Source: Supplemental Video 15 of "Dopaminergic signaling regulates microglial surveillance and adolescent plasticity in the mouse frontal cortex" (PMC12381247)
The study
The authors use two-photon imaging through a chronic cranial window in awake, head-fixed mice to ask whether microglia in the frontal cortex (area M2) respond to dopamine signalling, and how they interact with dopamine axons, in adolescents and adults. Mice are Cx3cr1-GFP (microglia carry GFP) crossed to Th-Cre; for optogenetics, virus injected in the ventral tegmental area gives dopamine axons ChR2-tdTomato.

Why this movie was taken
It is the adult (about P70-P100) unstimulated condition, with no optogenetic stimulation, for comparison with stimulated and with stimulated plus drug conditions. One greyscale panel, taken here to be the GFP (microglia) channel; no axon colour is shown. Images are 10 min apart, with printed times from 10 to 80 min (8 frames). Each is a maximum projection, probably of about 30 µm depth as in the sister movies; the available caption is cut off. Stacks were processed for drift and bleaching. Scale bar 20 µm.

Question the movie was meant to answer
How do adult microglia and their processes cover the surrounding tissue over this period without stimulation?

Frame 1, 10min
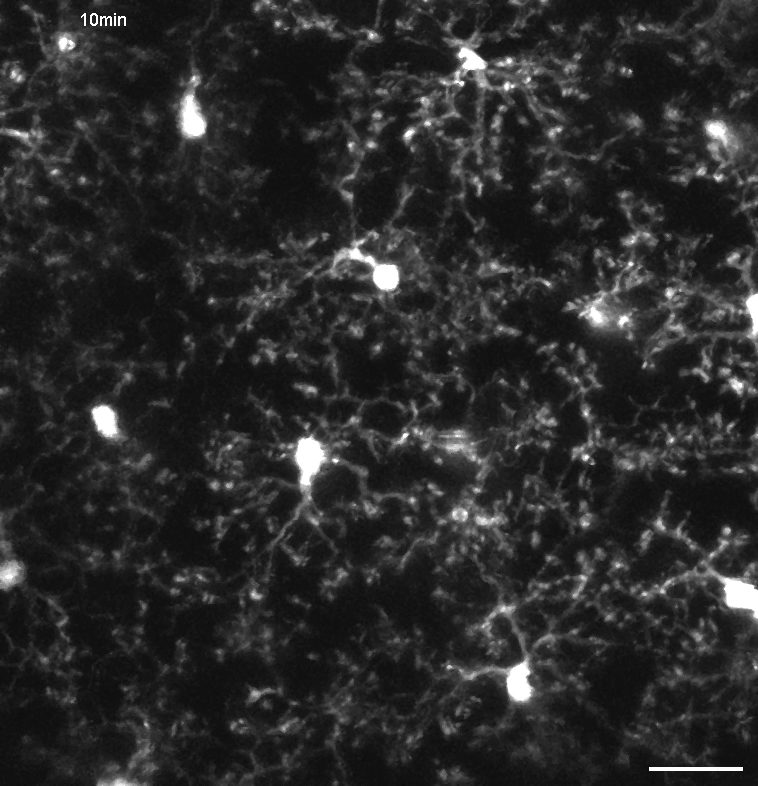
Microglia, the resident immune cells of the brain, are surveying adult frontal cortex with ramified arbors, each reaching from a compact cell body into its own patch of neuropil. Cx3cr1-driven GFP fills cell bodies only about 5-8 µm across, with nearest neighbours some 35-50 µm apart in projection, from which a few primary branches divide into a fine, tortuous meshwork with knobbed and occasionally ring-shaped ends. Compact cell bodies with fine branching fit a homeostatic state rather than an amoeboid, injury-reactive one, and no arbors converge on a common point as they would around a lesion. Cells that seem to lack branches probably have arbors outside the imaged slab.

In other work, such processes extend and retract over minutes by remodelling actin; baseline surveillance depends on the potassium channel THIK-1 but not on P2Y12, which instead directs processes toward damage (PMC5783715), and noradrenaline restrains it in awake mice through β2 receptors (PMC10925421). The study asks whether dopamine axons also steer them; this unstimulated adult sets the baseline.

At this moment coverage is extensive but incomplete: unlabelled gaps remain between branches, some probably neuronal cell bodies or vessels that processes skirt, others neuropil not currently being touched. One frame cannot show motility.

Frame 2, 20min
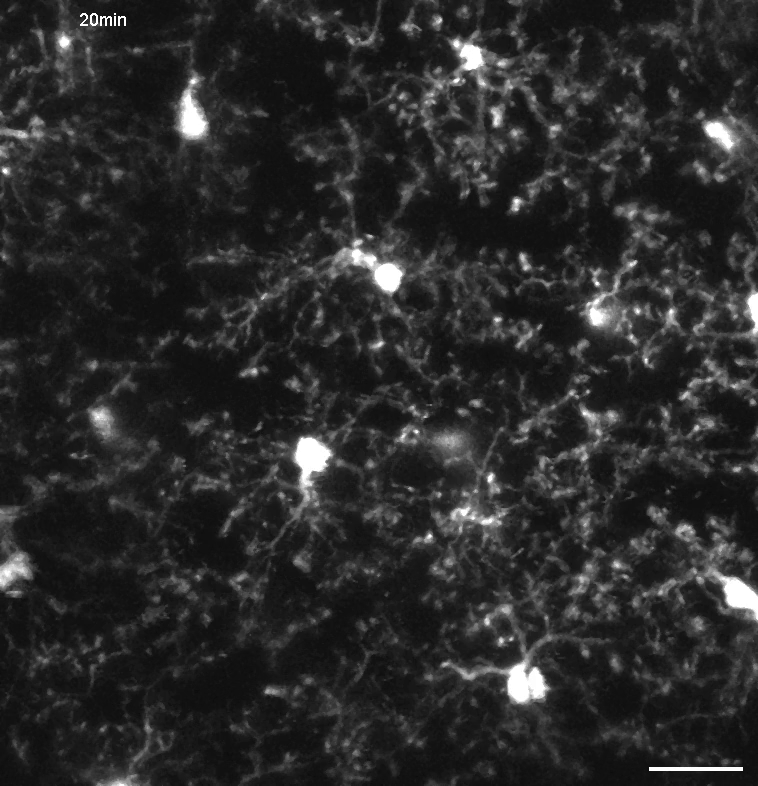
The microglia are reworking their fine processes while holding their cell bodies in place, the pattern expected of surveillance. Most cell bodies are where they were, and several primary branches persist, including the long arms of the cell near the bottom. The finer twigs and knobbed tips, by contrast, have largely changed arrangement within ten minutes: the ring above the central cell is no longer closed, and the short fingers on one side of the half-buried cell to the right have faded while its main branch remains. Actin-driven extension and retraction probably underlies this turnover.

Some of the change is probably not motility. One cell body on the left has dimmed, suggesting a slight depth shift. The bottom cell now looks double, more likely a neighbour entering the slab or motion than division.

The broad gap below the uppermost cell stays largely empty, so it may be a vessel or other obstacle, while smaller gaps are reshaped. No arbors converge on a target.

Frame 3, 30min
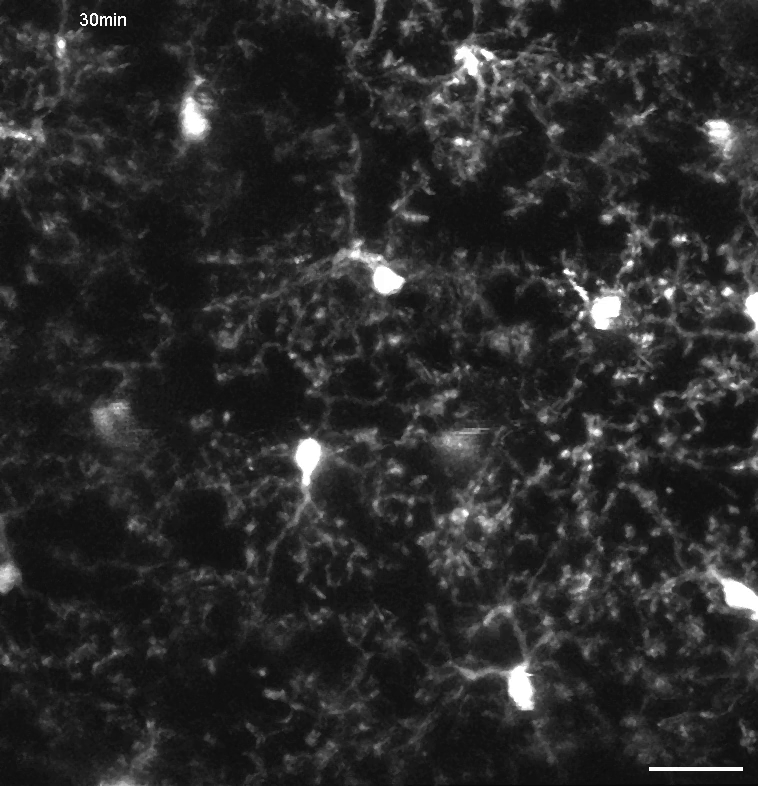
The microglia continue to survey, redistributing fine branches around anchored cell bodies and a few longer-lived primary arms. The central cell keeps its main arm, and the cell below it keeps its descending trunk while twigs around that trunk are rearranged. The bottom cell retains its leftward and upward arms and the base of the long curved arm on its other side; only that arm's outer length has become faint, through thinning or a small change in depth.

The half-buried cell to the right now shows a full, bright cell body and a stout beaded process absent ten minutes ago. Because body and branch brightened together, a depth shift probably explains much of this, though real extension may contribute. The bottom cell is single again, which favours motion over division or a neighbour arriving.

Processes rearrange around rounded gaps, perhaps neuronal cell bodies, while the broad gap below the uppermost cell stays mostly empty. Coverage is thus being redistributed, without clear convergence on a target.

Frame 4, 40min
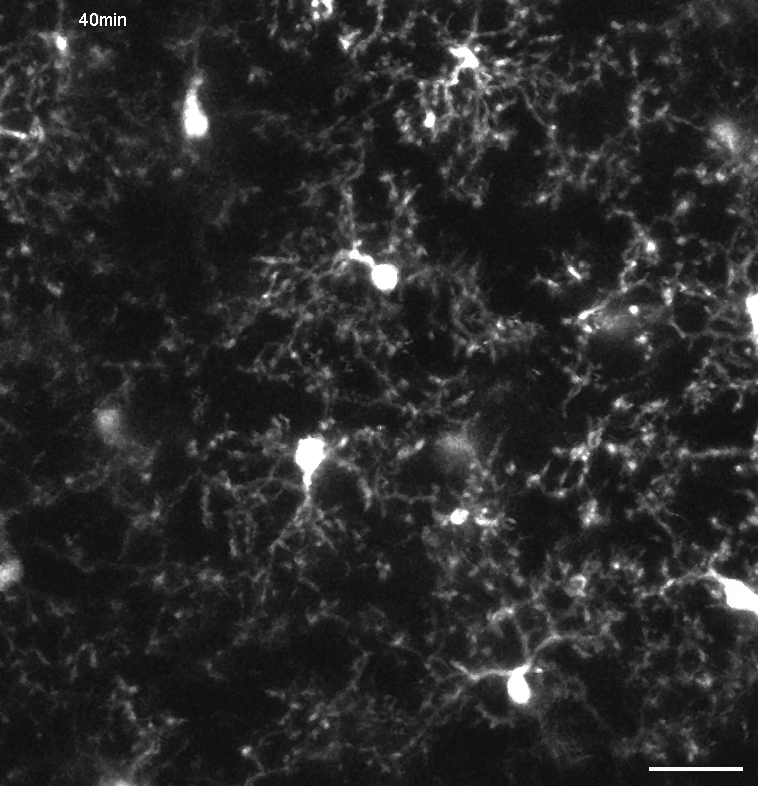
The microglia keep their cell bodies and proximal arms in place while their fine branches take up new positions, so surveillance continues without stimulation. The central cell retains its short stout arm, its branch point and, in beaded form, the long branches sweeping away from them, with many short twigs now filling the spaces between. The cell below it keeps its descending trunk and shows twigs on both sides. The bottom cell holds its leftward and upward arms, and its arm toward the right is clearer again, so that arm's earlier faintness was probably not lasting retraction.

Near the end of one of the bottom cell's branches, a process has curled into an open C around a small rounded area. It could be wrapping something or starting a phagocytic cup, but no label reports a target.

The half-buried cell to the right has lost its bright body, leaving a diffuse glow, while a fragment remains near the tip of its beaded process. This strengthens the depth-shift explanation and argues against migration or death.

The broad gap below the uppermost cell remains mostly empty, with only short processes at its margins, so it may be a persistent obstacle. No arbors converge on one site.

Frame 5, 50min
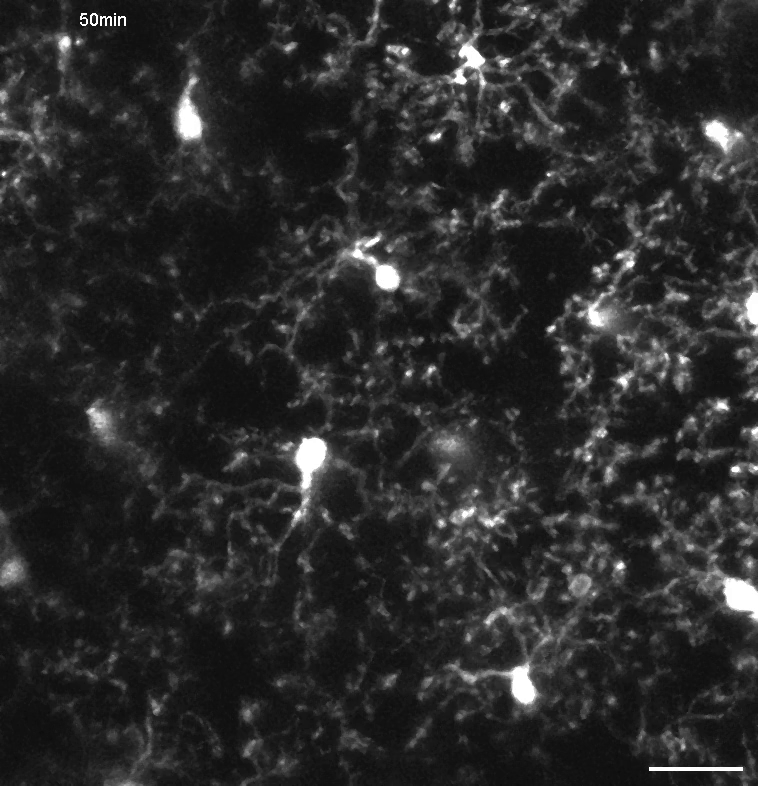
The microglial meshwork changes more in this interval than in any earlier one, while the cell bodies stay put. Fine-process overlap with the previous frame falls to about 14%, against 22-24% for each earlier ten-minute step, and it falls in all parts of the field at once. A process burst in every cell is possible, but a step in imaged depth, or a pause in imaging, explains such a uniform change more simply, so gains seen here cannot be read as pure extension. A previously diffuse body at upper right and part of the half-buried cell's body sharpen together, which fits a depth step.

With that limit, a sparsely covered patch beneath the half-buried cell now holds a dense mesh of short, knobbed twigs. Twigs also occupy the upper part of the broad gap below the uppermost cell, while the band nearer that cell thins and the gap's core stays dark. The central cell keeps its stout arm and long branches but has fewer twigs between them.

The open C near the bottom cell is now a closed ring, about 4-5 µm across, with a dimmer but still labelled centre. Because it spans the general rearrangement, it is a comparatively stable structure: a cup, a wrapped object or a swollen tip. No arbors converge on one site.

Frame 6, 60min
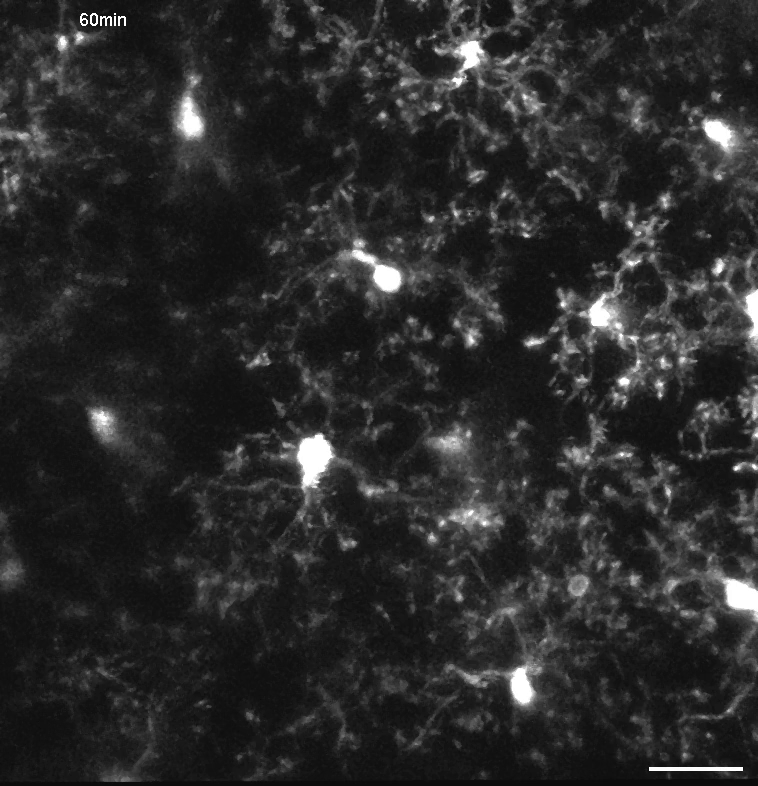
The microglia continue to survey from fixed cell bodies, and one now shows a likely extension into open neuropil. The half-buried cell on the right has a stout, blunt process reaching into the dark gap toward the central cell, its tip about 5 µm beyond the bright knob seen ten minutes ago. Actin-driven extension probably contributes, though the cell's body has also brightened, so a depth shift may expose more of an existing branch. Its finer processes now outline a rounded dark space, perhaps a neuronal cell body.

Other coverage shrinks: the central cell keeps its stout arm but loses much of its long fan, while the cell below it shows short twigs around its body and a fainter descending trunk. Fading across the left side is probably largely optical, because fine detail there softens as a whole.

Below the uppermost cell, twigs still hold the upper part of the broad gap and a few reappear nearer the cell, but the core remains dark, so a vessel or other obstacle there is still possible. The small ring near the bottom cell persists at the same place and size, possibly a phagocytic cup. Processes show no common target.

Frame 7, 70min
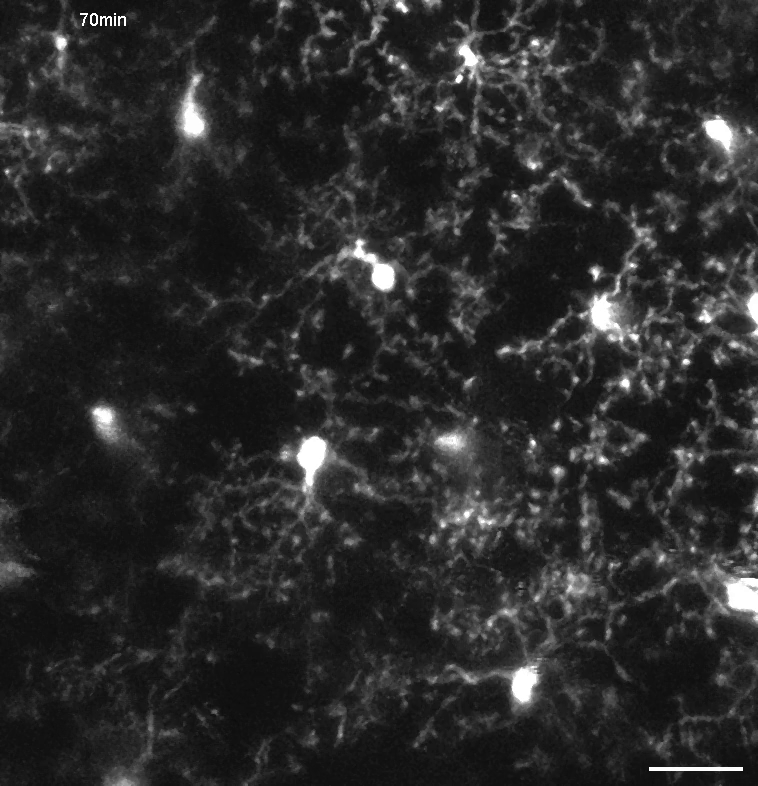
The microglia continue to survey from anchored cell bodies, and the clearest advance is the process probing the gap between the half-buried cell on the right and the central cell. Its tip lies about 6 µm farther into the gap than at 60 min, roughly 0.6 µm/min on average, while its cell body barely moves. A second outward step along the same path strengthens the case for actin-driven extension, though a tilted branch coming into view could still contribute.

This cell's twigs no longer clearly enclose the rounded space beside it, and the looped twigs farther below have given way to longer, thinner branches. The small ring near the bottom cell is partly masked by neighbouring twigs and motion streaks, but its rim and dimmer centre remain at the same place and size. In injured spinal cord slices, one phagocytic cup formed and retracted in about 4 min (PMC7250868), so a ring lasting this long may be a stalled engulfment, a wrapped object or a swollen tip instead.

The central cell's long fan is partly visible again, and finer branches appear around the cell below and the uppermost cell. Because many arbors sharpened together, better focus probably explains part of this gain. Processes still show no shared target.

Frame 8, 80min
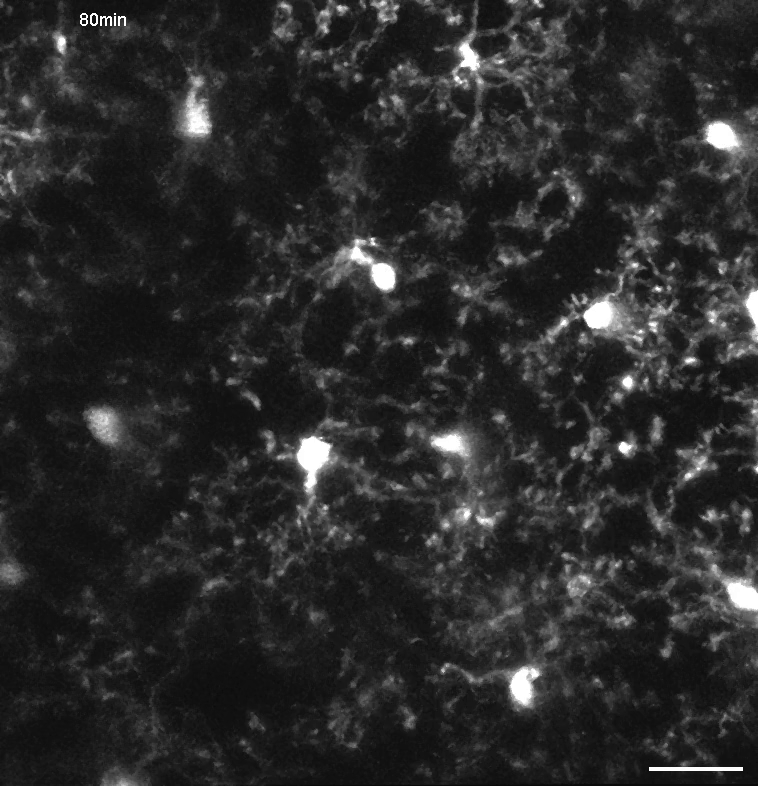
The microglia keep surveying from anchored cell bodies, and the process that had been advancing toward the central cell loses its bright, continuous outer shaft. The bright part now ends roughly 8-10 µm short of the 70-minute tip, but fainter, frayed material still runs along the old path to about the same end point. Partial retraction with local re-branching would explain this; so would thinning or a small change in focus, so withdrawal is not established.

Twigs below this cell abandon their triangular arrangement. Below and to one side of the uppermost cell, processes that formed an arc now close into a loop around a dark space about 5-6 µm wide, nearer the calibre of a capillary than a whole neuronal cell body. Twigs also enter the core of the broad gap there for the first time since it emptied, which argues against the whole gap being one obstacle. The central cell keeps its stout arm as its long fan blurs; the bottom cell keeps its leftward arm but loses most of its upward one. The small ring near it persists. Widespread blurring exaggerates the losses.

Over 70 minutes, stable cell bodies with shifting fine processes fit baseline surveillance: neuropil patches gain and lose contact, without convergence. With dopamine axons unseen, contact with them cannot be judged.

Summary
Microglia survey adult frontal cortex by keeping their cell bodies and a few proximal arms in place while rearranging the fine branches that touch neuropil. From 10 to 80 min the in-focus cell bodies moved by only about 1 µm. The central cell's stout arm and the bottom cell's leftward arm lasted throughout, whereas most twigs changed arrangement between frames. Actin-driven extension and retraction, known from other work, probably drives this turnover; Arp2/3-dependent actin branching is required for surveillance (PMC12993954).

The meshwork changed most between 40 and 50 min, across the whole field at once, probably because the imaged depth stepped or imaging paused. The dense twigs then seen below the half-buried cell on the right, and in the upper part of the gap below the uppermost cell, may therefore not be extension alone. That gap's core stayed dark until 80 min, when some twigs entered it. One process of the half-buried cell advanced about 5 µm by 60 min and another 6 µm by 70 min; at 80 min its outer shaft was faint and frayed, so its withdrawal is uncertain. No arbors converged on a common target.

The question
Without stimulation, adult microglia cover the tissue incompletely at any moment, but their processes reach different neuropil over time. The movie answers the question partly. Bright fine processes occupy about 11-14% of the projected area in each frame at one fixed threshold. Similar amounts are gained and lost at each step, and by 80 min about half the area has been occupied at least once. The final pattern overlaps the first barely more than chance. This is redistribution rather than net expansion: coverage holds steady on the right and falls on the left, where the image also softens. Depth changes inflate the turnover, especially at 40-50 min, and 10-minute sampling misses faster movements. With neither dopamine axons nor a stimulated condition shown, the movie cannot reveal dopamine's effect.

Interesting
1. Proximal arms outlast fine twigs. Stable arms may be microtubule-supported scaffolds for actin-rich, exploratory tips. I am confident of the differing persistence, but the mechanism is a guess. Faster volumetric imaging with cytoskeletal reporters, plus local actin or microtubule disruption, would test it.

2. A process near the bottom cell curls into an open C at 40 min, closes into a ring about 4-5 µm wide by 50 min, and remains there at 60, 70 and 80 min, partly masked at 70. It could be a phagocytic cup, a process wrapping a structure, or a swollen tip. It outlasts a cup cycle of about 4 min illustrated in injured spinal cord slices (PMC7250868), so my confidence in ordinary phagocytosis is low. Single-plane stacks with synaptic, dying-cell and lysosomal labels would distinguish these.

3. Twigs outline rounded dark spaces, notably beside the half-buried cell at 60 min and, around a space 5-6 µm wide, below the uppermost cell at 80 min. They may be contacting neuronal cell bodies or skirting vessels; the second is closer to a capillary in size. I am moderately confident of the outlines, not of their contents. Neuronal and vascular labels would test identity, and P2Y12 blockade would test whether contact is purinergic, since P2Y12 is not needed for baseline surveillance (PMC5783715).

